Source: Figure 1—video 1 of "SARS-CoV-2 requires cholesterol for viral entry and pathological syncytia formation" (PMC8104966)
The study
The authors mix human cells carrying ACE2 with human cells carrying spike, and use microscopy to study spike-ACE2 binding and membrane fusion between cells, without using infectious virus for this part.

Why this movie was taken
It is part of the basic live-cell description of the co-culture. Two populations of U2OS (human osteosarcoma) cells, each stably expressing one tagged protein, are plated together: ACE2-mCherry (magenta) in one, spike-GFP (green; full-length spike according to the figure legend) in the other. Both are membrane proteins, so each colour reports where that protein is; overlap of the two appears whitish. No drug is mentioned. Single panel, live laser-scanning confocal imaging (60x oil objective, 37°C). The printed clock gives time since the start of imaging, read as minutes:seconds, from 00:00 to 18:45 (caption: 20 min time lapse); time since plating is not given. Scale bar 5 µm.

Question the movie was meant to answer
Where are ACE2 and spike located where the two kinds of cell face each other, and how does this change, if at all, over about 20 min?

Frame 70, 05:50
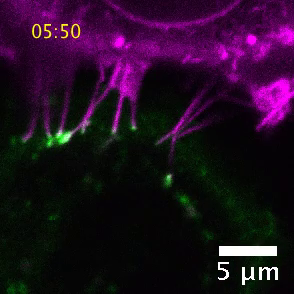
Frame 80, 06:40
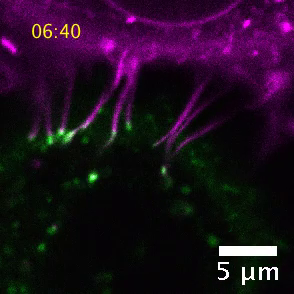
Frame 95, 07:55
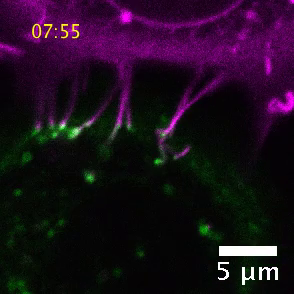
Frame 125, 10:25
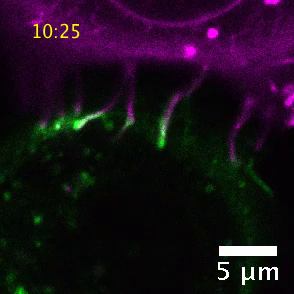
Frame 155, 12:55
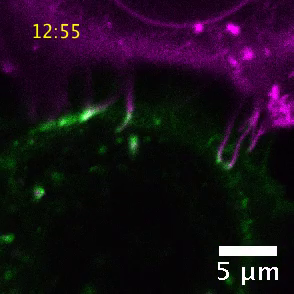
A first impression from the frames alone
Spike climbs up the side of an ACE2 process, with a pale mixed veil next to the shaft before the rod forms. Frames: at 09:10 a thin spike line lies against one side of the ACE2 shaft. At 09:35-10:00 a faint greyish veil or loop carrying both signals stands beside it, and by 10:25 several µm of shaft are mixed. The one-sided start and the veil fit a spike-cell membrane sleeve zippering up the process, like a phagocytic cup. The alternative is a local hemifusion or fusion event letting spike diffuse along the shaft. The two predict different things: an advancing front beside the shaft versus a graded signal within it.

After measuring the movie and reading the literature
Spike-cell finger passes beside an ACE2 process
In one event, a thin line of spike that seemed to climb the side of an ACE2-bearing process is best read as a separate finger of the spike cell that later stands apart from it, while the mixed rod belongs to an older contact at the base.

The first reader saw spike climb one side of an ACE2 process, then a pale veil, then a mixed rod, and proposed a zippering membrane sleeve. What would decide this (a z-stack, membrane and cytosol dyes, faster imaging, fusion-dead spike) cannot be run on this movie. It is one event, seen at seven time points 25 s apart.

The side line is real. It advances about 2 µm in one interval, and at 09:10 its peak lies 0.26-0.52 µm to the right of the ACE2 peak; most control objects agree within a pixel, apart from some at this anchor in earlier frames. Bleed-through is about 5%.

The next pictures change its meaning. Its lower half moves away from the ACE2 strand, from 0.9 to 2.4 µm, and by 10:50 a 5.7 µm green filament stands free with ACE2 at background. I read it as a finger of the spike cell passing beside, over or under the process. Two cautions: that line and filament are one object is inferred from continuous positions, and the upper half still coincides with ACE2 to within a pixel until 10:25. The paper's Figure 3-figure supplement 1A shows spike-cell fingers among ACE2 protrusions.

The rod is mostly older. It reaches 3.8 µm by frame 100, before the veil, partly when two bright objects join, and mixed area falls afterwards, though that fall depends on threshold and focus. Against a purely passive rod, its spike signal at fixed heights rises two- to three-fold between frames 115 and 125. Some comes from the anchor moving up; some may be true spread. A short sleeve or local membrane mixing there remains open.

The veil is a fainter second ACE2 strand, like the forks seen earlier, and it does carry spike for an unknown reason.

Fusion is not required for a mixed rod: in Figure 1D a spike fragment without the fusion machinery gives mixed protrusions within minutes. Neither of the two other movies can resolve this sequence.

The paper reports clusters at ACE2 protrusions but, in what I read, not this event. Touching by filopodia is known, for example for HIV-carrying dendritic cells. What is left is modest: one finger that lay along an ACE2 process and left without visible clustering, with contact itself unproven.

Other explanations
A. Spike-cell sleeve zippering up the process. For: one-sided start, 2 µm advance in 25 s, upward brightening of the rod in frames 115-125, spike on the veil. Against: the side line ends as an ACE2-free filament. About 10% for the line; about 30% for a short sleeve on the rod itself.

B. Hemifusion or local pore with spike diffusing along the shaft. For: graded rod; upper green coinciding with ACE2 in frames 115-125. Against: displaced green at frame 110, separate filament later. In the paper's Fig. 1D an RBD construct lacking the fusion machinery also gives mixed protrusions, so fusion is not required. About 7% for the line; untested for the rod.

C. Misregistration or bleed-through. Against: control offsets mostly under 1 px, bleed-through 5%, filament G 33 with R 6. For: outlying offsets at this anchor. About 3%.

D. Projection without touching: a sub-version of the preferred account, not separable here (perhaps 40% of it).

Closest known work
Nearest, opened: PMC8104966 (source): mixed ACE2-spike protrusions and, in Figure 3-figure supplement 1A, spike-cell fingers among ACE2 protrusions. Left as new: only the time course of one finger lying along a process and later standing free of it.
PMC3369929 (opened in passages): HIV-carrying filopodia sweep over, touch and tether T cells; same brief touching, different virus and cells.
PMC10507024 (opened in passages): spike/ACE2 synapses with parallel membranes under 20 nm apart; no filopodium event.
Abstracts only: PMC2709449, PMC3788765. Sherer et al. 2007 seen only as a citation, not opened.

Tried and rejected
Chromatic shift, bleed-through, frame repeats. My first statement that there is no net climb was too strong: mixed area falls, but row profiles show the rod's spike signal rising. Hand-placed profiles mixed several strands and were replaced. Automated search for green-only filaments gave 32 detections, unvalidated, so not used as a count of filopodia. Repeats in videos 2 and 3 not testable.

